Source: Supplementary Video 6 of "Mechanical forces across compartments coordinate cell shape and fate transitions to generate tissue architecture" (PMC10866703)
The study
The authors use live imaging of intact mouse embryos, laser ablation, genetics and modelling to study how the hair follicle placode, a local thickening of the embryonic epidermis, takes shape, and what mechanical forces act on it from the epidermis and the underlying dermis.

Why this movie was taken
It is a laser-cut test of mechanical stress in the fibroblasts surrounding the placode, in a whole E15.5 embryo. Membrane-targeted Tomato (grey) outlines the cells; it reports membranes, not force. Left panel: the fluorescence image alone. Right panel: the same field with yellow arrows from particle image velocimetry (PIV), giving size and direction of tissue displacement; the red rectangle marks the ablated region, cut with a two-photon laser at 800 nm. Confocal, one frame per second for 40 s, ablation at t = 5 s; the clock runs 00:00 to 00:40. Red scale bar 20 µm (the caption prints "20 mm", presumably a typo).

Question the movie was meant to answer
After the cut, do the fibroblasts and the placode cells move, and if so in which direction and how far?

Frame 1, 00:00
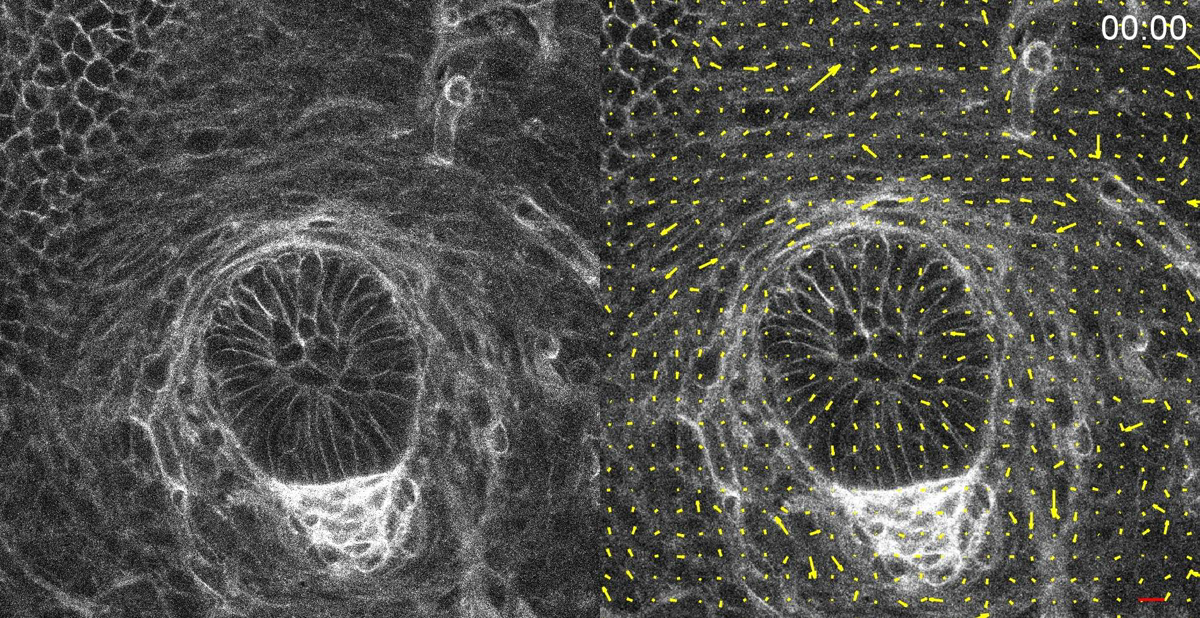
At this level the hair follicle placode is a compact epithelial bud sunk into the dermis. Its cells are elongated and arranged radially, with membranes running from the rim toward a few small profiles at the centre. Dermal fibroblasts surround it, flattened and wrapped around the rim in concentric layers, a pattern that fades into looser mesenchyme farther out. The bright, tightly packed cluster capping one side is probably the dermal condensate, the fibroblasts that signal to the placode and later form the papilla; its brightness likely reflects densely packed membrane. Tube-like profiles nearby are probably small vessels, and the polygonal sheet in the far corner is epidermis caught by the same optical plane.

In developing skin, epithelium and dermis exchange signals while the placode cells rearrange and invaginate. The circular fibroblast alignment suggests a ring that could be contractile and squeeze the bud, but cells merely stretched around a growing bud would look similar. Cutting the ring tests this: if it carries tension, its cut ends should recoil within seconds, and the placode may bulge toward the gap.

The tissue is still intact, five seconds before the cut. PIV vectors are mostly short and share no tissue-wide direction, so they give the baseline, with scattered longer arrows probably tracking noise.

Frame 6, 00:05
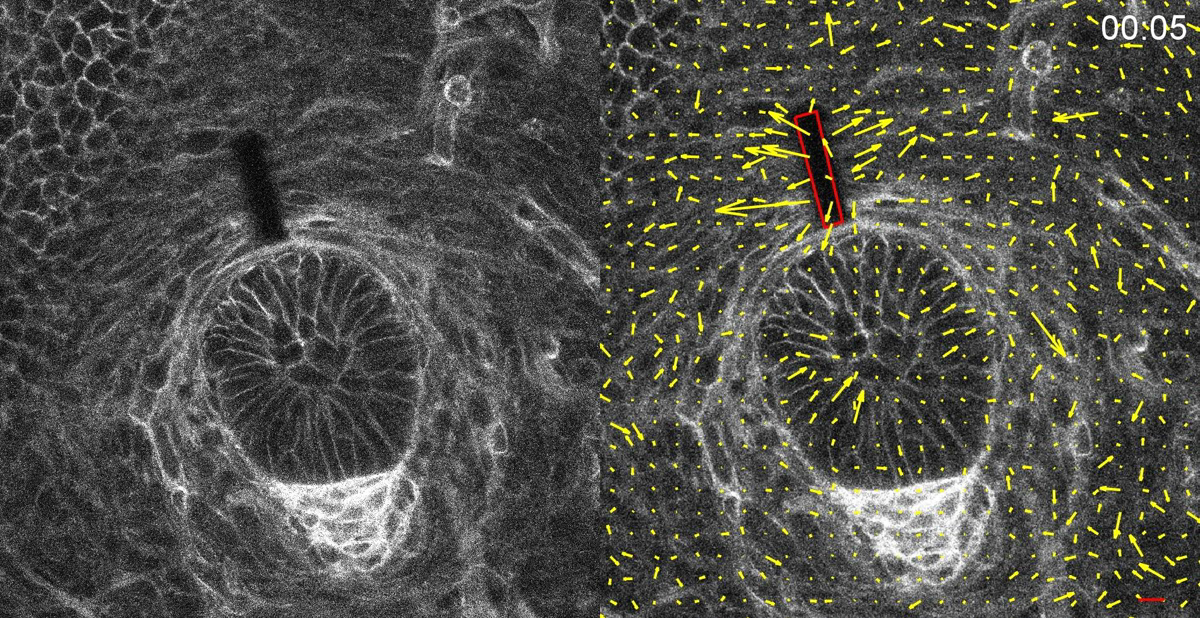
The fibroblasts have just been cut across their long axis, and those on either side begin to pull away from each other. The dark slot runs outward from the placode rim across the circumferential layers, and within one second the flanks part by about 1.2 µm by the printed bar (perhaps half that, since the bar makes the epidermal cells look unusually large). Motion is greatest beside the slot and falls off with distance, roughly along the fibroblasts' alignment. Recoil this fast fits release of stored tension, probably held by actomyosin in the fibroblasts together with the matrix they grip, and it favours a tensed ring over cells passively wrapped around the bud.

Before the cut the same fibroblasts show no coherent movement; the longer vectors at 00:03 occur across the field and look like noise. Vectors are absent at 00:04, as expected if that last intact frame is the reference from which displacement is counted.

The slot is somewhat wider than the targeted strip and marks lost membrane signal, so the recoil, not the darkness, is the evidence for a mechanical cut.

The placode keeps its outline and radial cells, and its cells show no measurable shift toward the cut.

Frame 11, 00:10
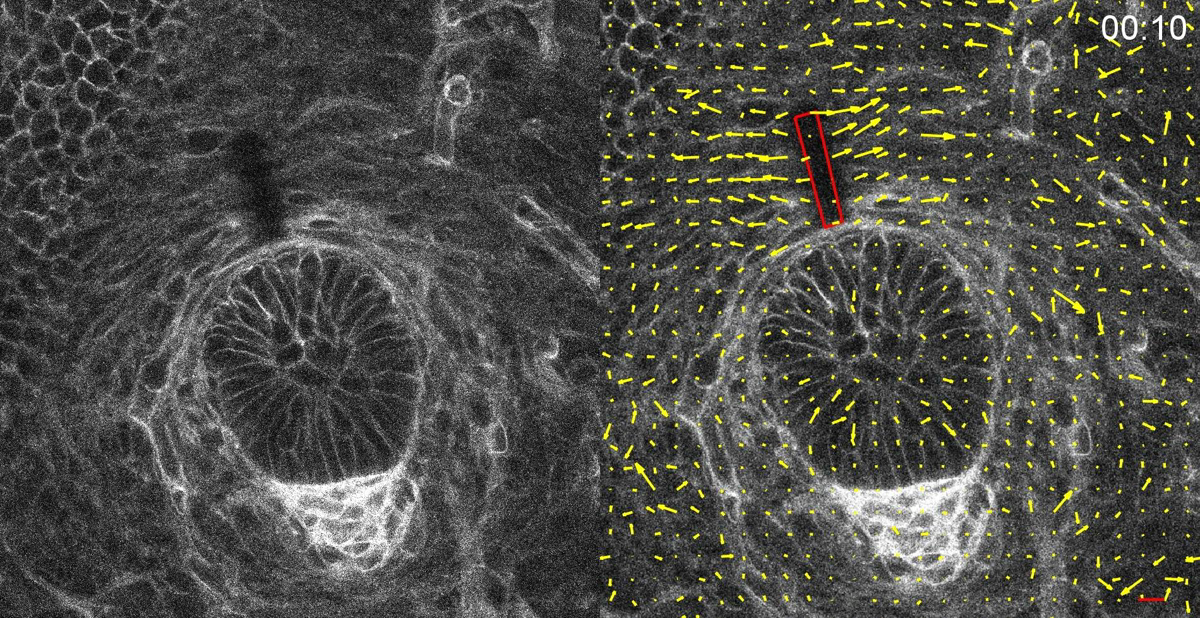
The severed fibroblast layers keep drawing apart, and the recoil is now a coherent flow on both sides of the cut. Vectors that fanned out unevenly at first line up by 00:07 to 00:09. The flanks have separated by roughly 2.2 µm by the printed bar, nearly twice the first second's opening, and smaller displacements are detectable most of a placode diameter away. Such long reach suggests that fibroblasts and matrix carry tension as a linked network around the placode. Movement that continues over seconds while slowing, rather than one snap, fits a viscoelastic tissue whose release is slowed by drag.

The slot's edges soften, its shadow broadens and its interior brightens. As the interior returns it partly shows the same membrane pattern as before the cut, so much of the darkness was probably bleached membrane refilled by unbleached label diffusing in. Bleaching alone would not drive such ordered, opposed motion, so load-bearing structures were evidently cut as well.

The placode holds its shape, without consistent motion toward the gap; a long central arrow at 00:09 is isolated and gone a second later. The bright innermost band still looks continuous beneath the slot, so it may have escaped the cut and still restrain the bud.

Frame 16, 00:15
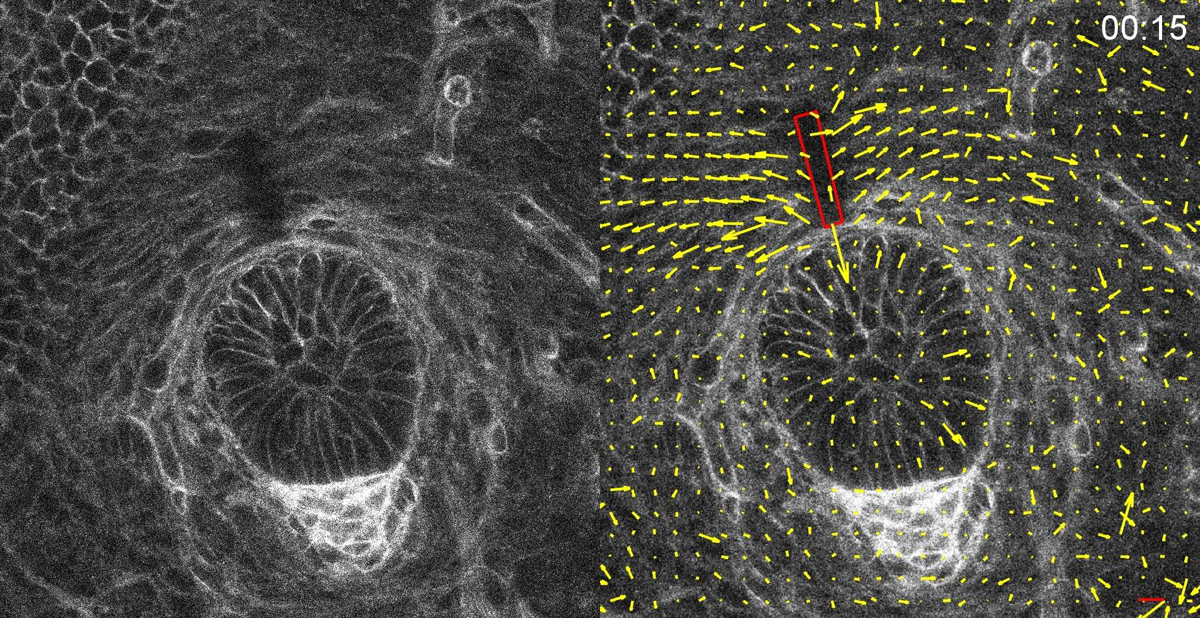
The cut fibroblast layers are still moving apart ten seconds after ablation, more slowly than at first. Their separation has grown to nearly 3 µm by the printed bar, while single-second vector lengths flicker, weaker beside the cut at 00:13 and strong on both flanks at 00:14. Displacement is still greatest beside the cut and fades along the ring. By 00:15 vectors on one flank bend down around the placode rim, as expected if aligned fibroblasts and their matrix pass the release along the ring.

Because displacement appears to be counted from the last intact frame, persistent arrows alone could mean tissue held open; it is their slow growth that shows continuing recoil. The dark slot broadens and fades much more than the flanks move apart, so its edges are not the cut ends of the cells and its width overstates the opening.

The placode keeps its outline. A few short vectors beneath the cut point outward at 00:15, a first hint of bulging, with an average shift near 0.1 µm that is at the limit of detection. The long inward arrow at 00:11 and 00:15 is unsupported by its neighbours and probably a tracking error at the slot's edge.

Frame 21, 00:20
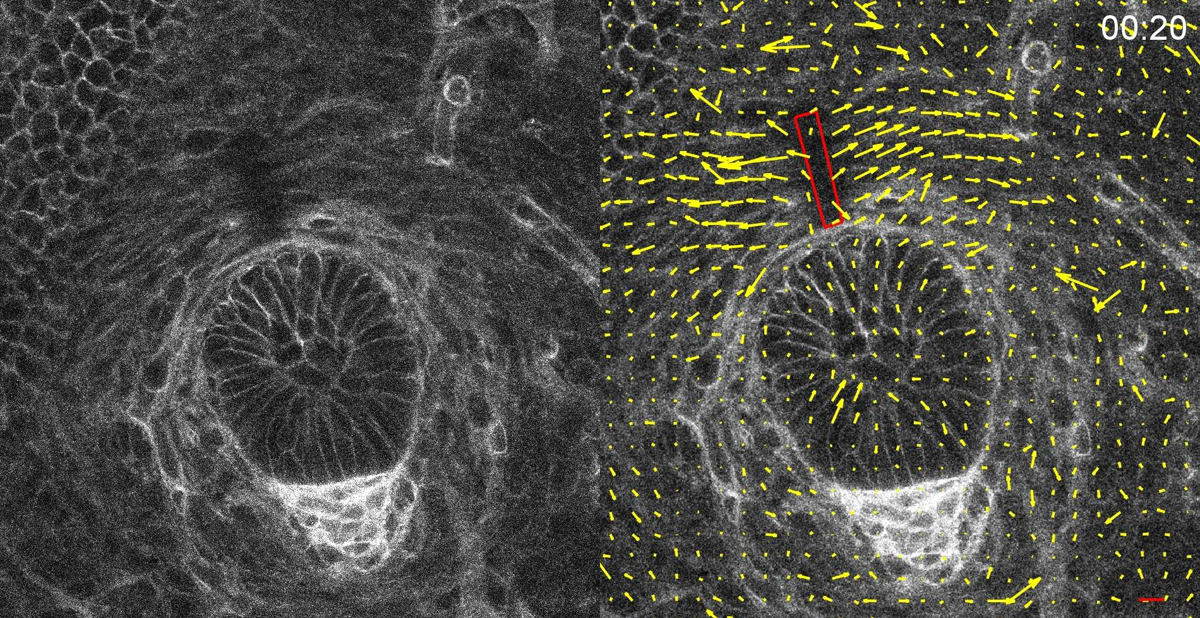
The cut fibroblast layers are approaching an open, relaxed state: fifteen seconds after ablation they have covered about four fifths of the distance they appear to be heading for, and are still creeping apart. About a third of the present opening came in the first second and the rest ever more slowly, so the release combines an elastic snap with a slower viscous phase. Vectors on both flanks still point away from the wound, and at 00:20 those on one side arc along the fibroblast layers. The small lumen close to the placode rim hardly moves sideways, while fibroblasts just outside it do, which fits inner layers that were spared by the cut. The dark slot fades into a diffuse shadow, yet the flanks show no convergence that would indicate closure.

In the placode half nearest the cut, cells have now shifted slightly toward the wound, by roughly 0.2 µm by the printed bar, strengthening the hint of bulging. The opposite half gives no reliable displacement and the outline looks unchanged, so any yielding is slight. The surviving inner band, or the placode's own stiffness, may limit it.

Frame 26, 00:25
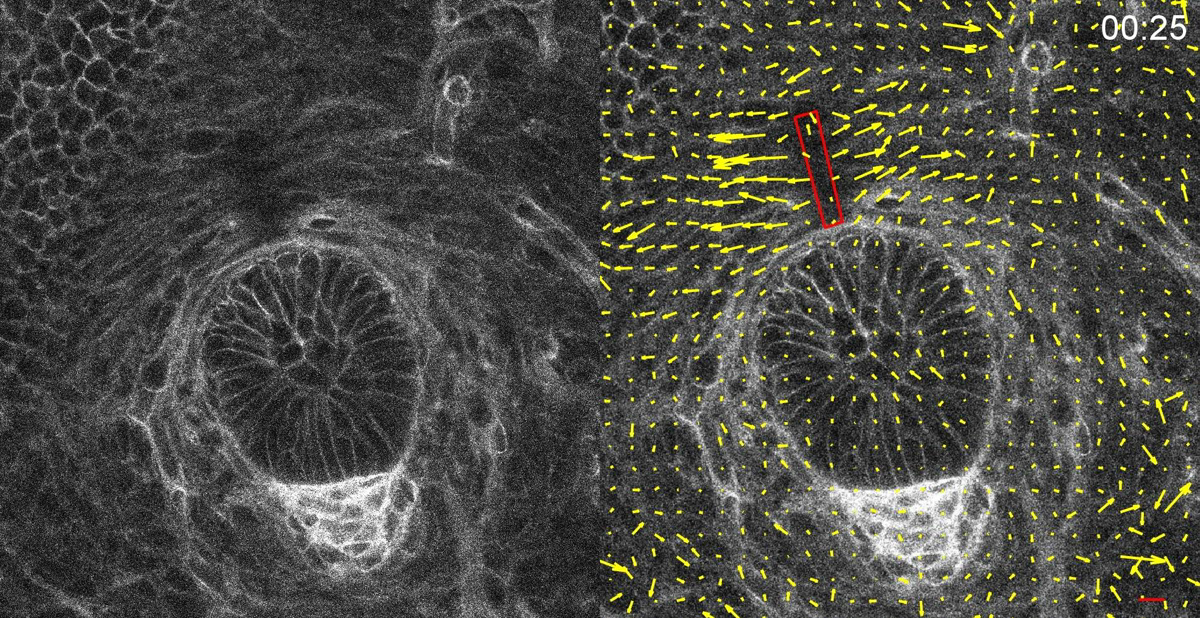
The fibroblast ring stays open and relaxed twenty seconds after the cut, with little further change. Vectors on both flanks still point away from the wound, and their strength alternates, stronger on one side at 00:22 and on the other at 00:24, so neither a lasting asymmetry nor a decline can be read from them. No flow reverses toward the cut even as its shadow fades further, so the fibroblasts show no sign of re-tensioning or closing the gap; in other tissues, actomyosin repair usually takes minutes.

On one side, short vectors repeatedly follow the placode rim away from the wound, supporting the idea that linked fibroblasts and matrix pass the release along the ring.

Placode cells nearest the cut still show small displacements toward it, while longer central arrows change direction from second to second and are probably noise. The smooth outline and intact-looking inner band again suggest only slight yielding.

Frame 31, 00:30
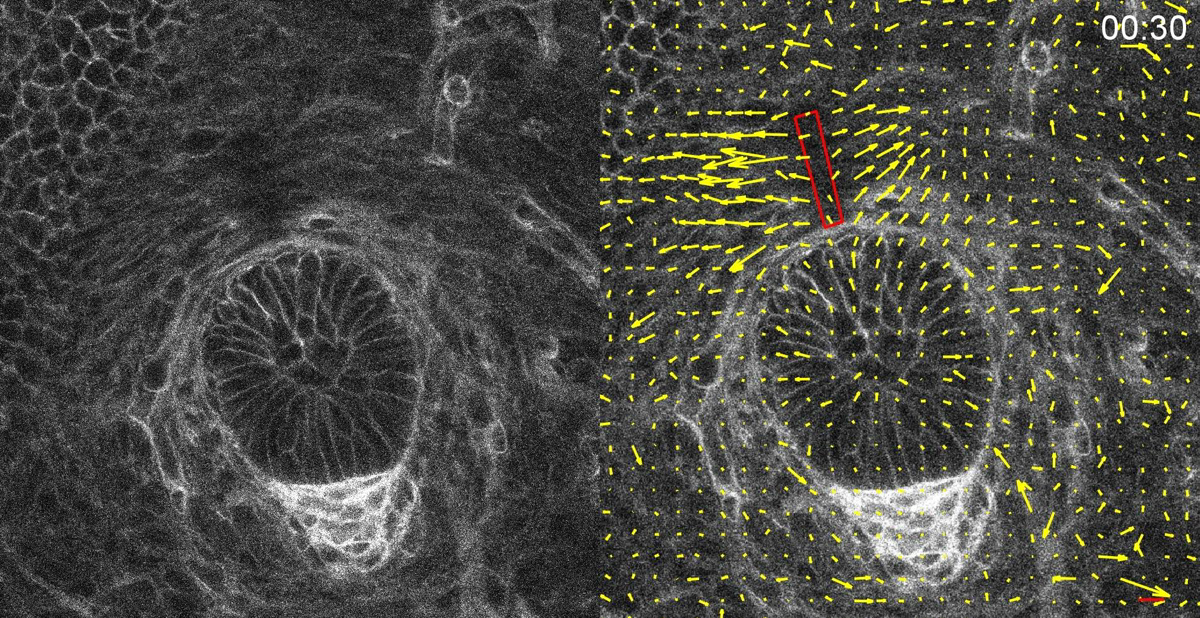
The placode keeps a small, steady yield toward the weakened side of its ring. From 00:28 to 00:30, short vectors in the half nearest the cut, including along the rim, mostly point outward toward the wound, but their average size, about 0.2 µm by the printed bar, has hardly grown since about 00:16; the opposite half shows no net shift. The bright band hugging the bud beneath the cut has moved outward slightly more than the cells inside it. A shift of the whole embryo should have moved both halves alike, so a local release of confinement fits better: the bud was probably held under compression by the fibroblasts, and the cut lets it relax slightly outward. The outline looks unchanged and the inner band appears continuous.

The severed fibroblasts remain pulled apart, with at most slow further creep and no reversal. Relative to the line of the cut, both flanks move outward from the placode as well as away from the wound, though the slant is easier to see on the flank whose vectors rise steeply from the layers. The bulging bud may be pushing them, or outer tissue may draw the freed ends outward.

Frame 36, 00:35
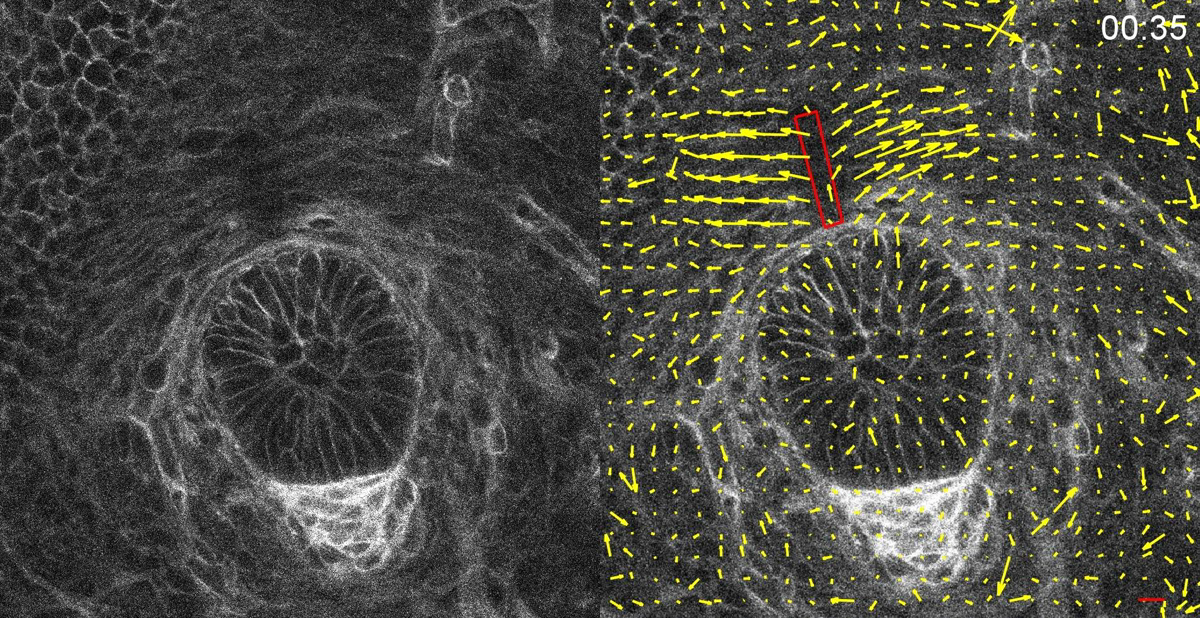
The severed fibroblasts stay pulled apart thirty seconds after the cut, and the placode keeps its slight lean toward the gap. Flank vectors weaken and recover within seconds, with long arrows on both sides again at 00:35, but the average separation has levelled off near 4 µm by the printed bar. This fits a ring that has released its tension and now holds a new resting position, with no sign of re-tensioning or closure.

In the placode half nearest the cut, short vectors mostly point outward, and by 00:35 they fan along the rim toward the wound and both its flanks. Such a fan is what local bulging should produce once circumferential confinement weakens, and the band around the bud beneath the cut is still creeping outward, slightly ahead of the cells inside. This strengthens the case that the fibroblasts were compressing the bud. The far half shows no net shift. The outward slant of both flanks also persists, so it is not single-frame noise, and it remains after slight whole-field drift is removed.

The long inward arrow at the cut's inner end at 00:34 vanishes a second later and is probably a tracking error. The placode's radial cells and outline look unchanged, so the yielding is still small.

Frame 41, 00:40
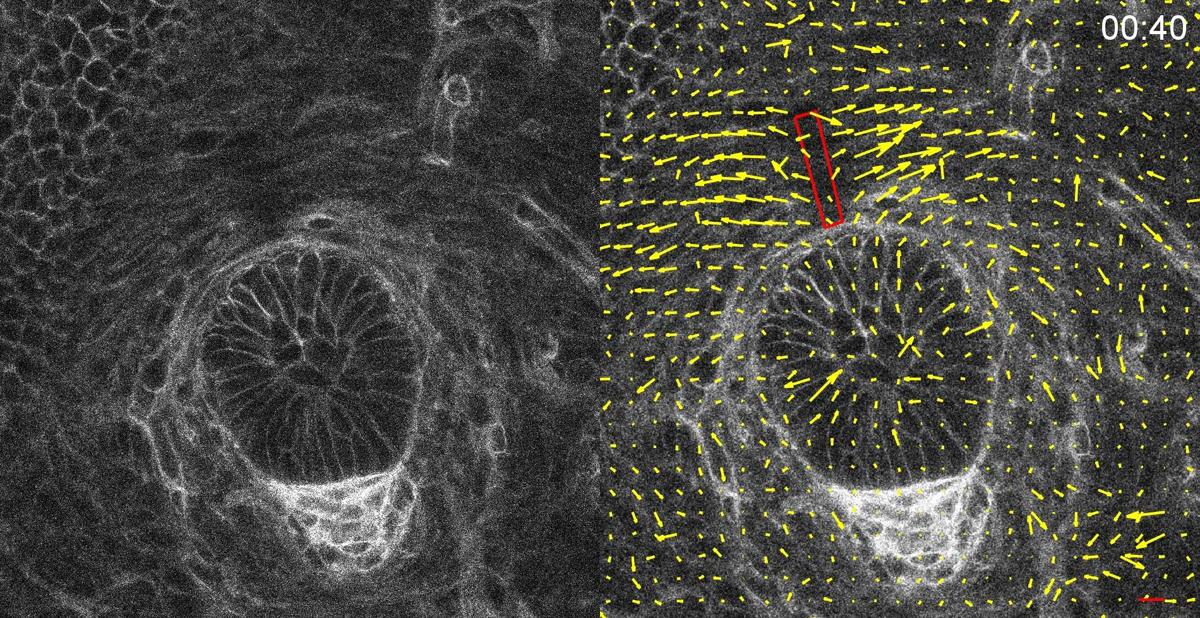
The fibroblast ring ends the movie open and relaxed, thirty-five seconds after the cut. Flank vectors still point away from the wound and follow the fibroblasts around the rim on one side; their strength fluctuates, but there is no further net opening, reversal or closure. Epidermal cells in the far corner keep the same profiles, so movement in depth is unlikely to be large, and the flicker is better explained by image noise. The whole field has drifted sideways by about 1 µm, and the opposed recoil remains when that is removed.

Placode cells nearest the cut keep their small outward lean of about 0.2 µm, and the band hugging the bud beneath the cut reaches about 0.4 µm. Although some far-half vectors point inward at 00:39 to 00:40, that half shows no net movement toward the cut, which argues against a shift of the whole bud.

Overall, the fibroblasts move apart with a slight outward slant, while the placode yields less, toward the gap. This supports a tensed ring compressing the bud, with the uncut inner band perhaps limiting its expansion. Whether actomyosin generates the tension, or growth of the bud stretches the ring, cannot be told from this cut alone.

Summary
The placode is an epithelial bud of radially arranged cells, wrapped by flattened dermal fibroblasts in concentric layers. Before the cut the tissue is at rest, with no coherent displacement. The cut at 00:05 crosses the outer layers, and the fibroblasts on both flanks pull apart. About a third of the final opening comes within the first second, over half by 00:10 and about four fifths by 00:20; it levels off by about 00:30 without closing. An elastic snap followed by slower creep fits a viscoelastic network of cells and matrix under tension, and smaller displacements are detectable most of a placode diameter away. The placode responds less and later: cells nearest the cut shift slightly toward it from about 00:15 and then hold, while the band around the bud beneath the cut continues to creep outward. The bud's outline and radial cells look unchanged. Together this fits a tensed fibroblast ring compressing the bud. The movie does not identify what generates the tension; fibroblast actomyosin and stretch by the growing bud both remain possible.

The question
Mostly answered for this one cut. The fibroblasts move away from the cut on both sides, from 00:05, with an additional slant outward from the placode. Tissue beside the cut separates by about 4 µm in all by the printed bar (roughly 2.5 µm on one flank and 1.5 to 2 µm on the other). The placode cells nearest the cut move outward, toward the gap, by only about 0.2 µm; the far half shows no net shift toward the cut, so movement of the whole bud is unlikely. These sizes carry a scale doubt: by the printed bar the epidermal cells in the corner would be about 21 µm across, against about 9 µm in the paper's E15.5 epidermis movie, so true distances may be less than half as large. The drawn arrows greatly exaggerate displacement, and appear to count it from 00:04, the last intact frame. One cut, without an uncut or radial control, cannot establish reproducibility.

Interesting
1. The innermost band beneath the cut looks continuous throughout and bows outward by about 0.4 µm by the printed bar, more than the placode cells inside it. It could be inner fibroblasts, basement membrane or both, still restraining the bud and explaining its small yielding. Moderate confidence that it survives and bows, low that it restrains. Cut it alone and together with the outer layers, with laminin and fibroblast labels.

2. Both flanks slant outward from the placode as they part. The slant is more obvious on one side, because the layers there lie at a different angle, but measured against the line of the cut it occurs on both, and it remains after drift is removed. A bulging bud pushing the freed ends, or outer dermis pulling them, could cause this. Fairly sure of the pattern, unsure of cause. Repeat cuts at several angles around the bud and compare with uncut embryos.

3. The dark slot broadens as it fades, far more than the flanks separate, while much of the original membrane pattern returns inside it. Bleached membrane refilled by lateral diffusion of unbleached label explains this better than new tissue entering from another depth. In fly embryos, too weak a two-photon pulse bleaches without rupturing the cytoskeleton [PMC10366990]; here the recoil shows that tension was released, but perhaps not every cell was severed. Moderate confidence. Take fast z-stacks, add a viability dye, and compare with low-power bleaching of the same strip.

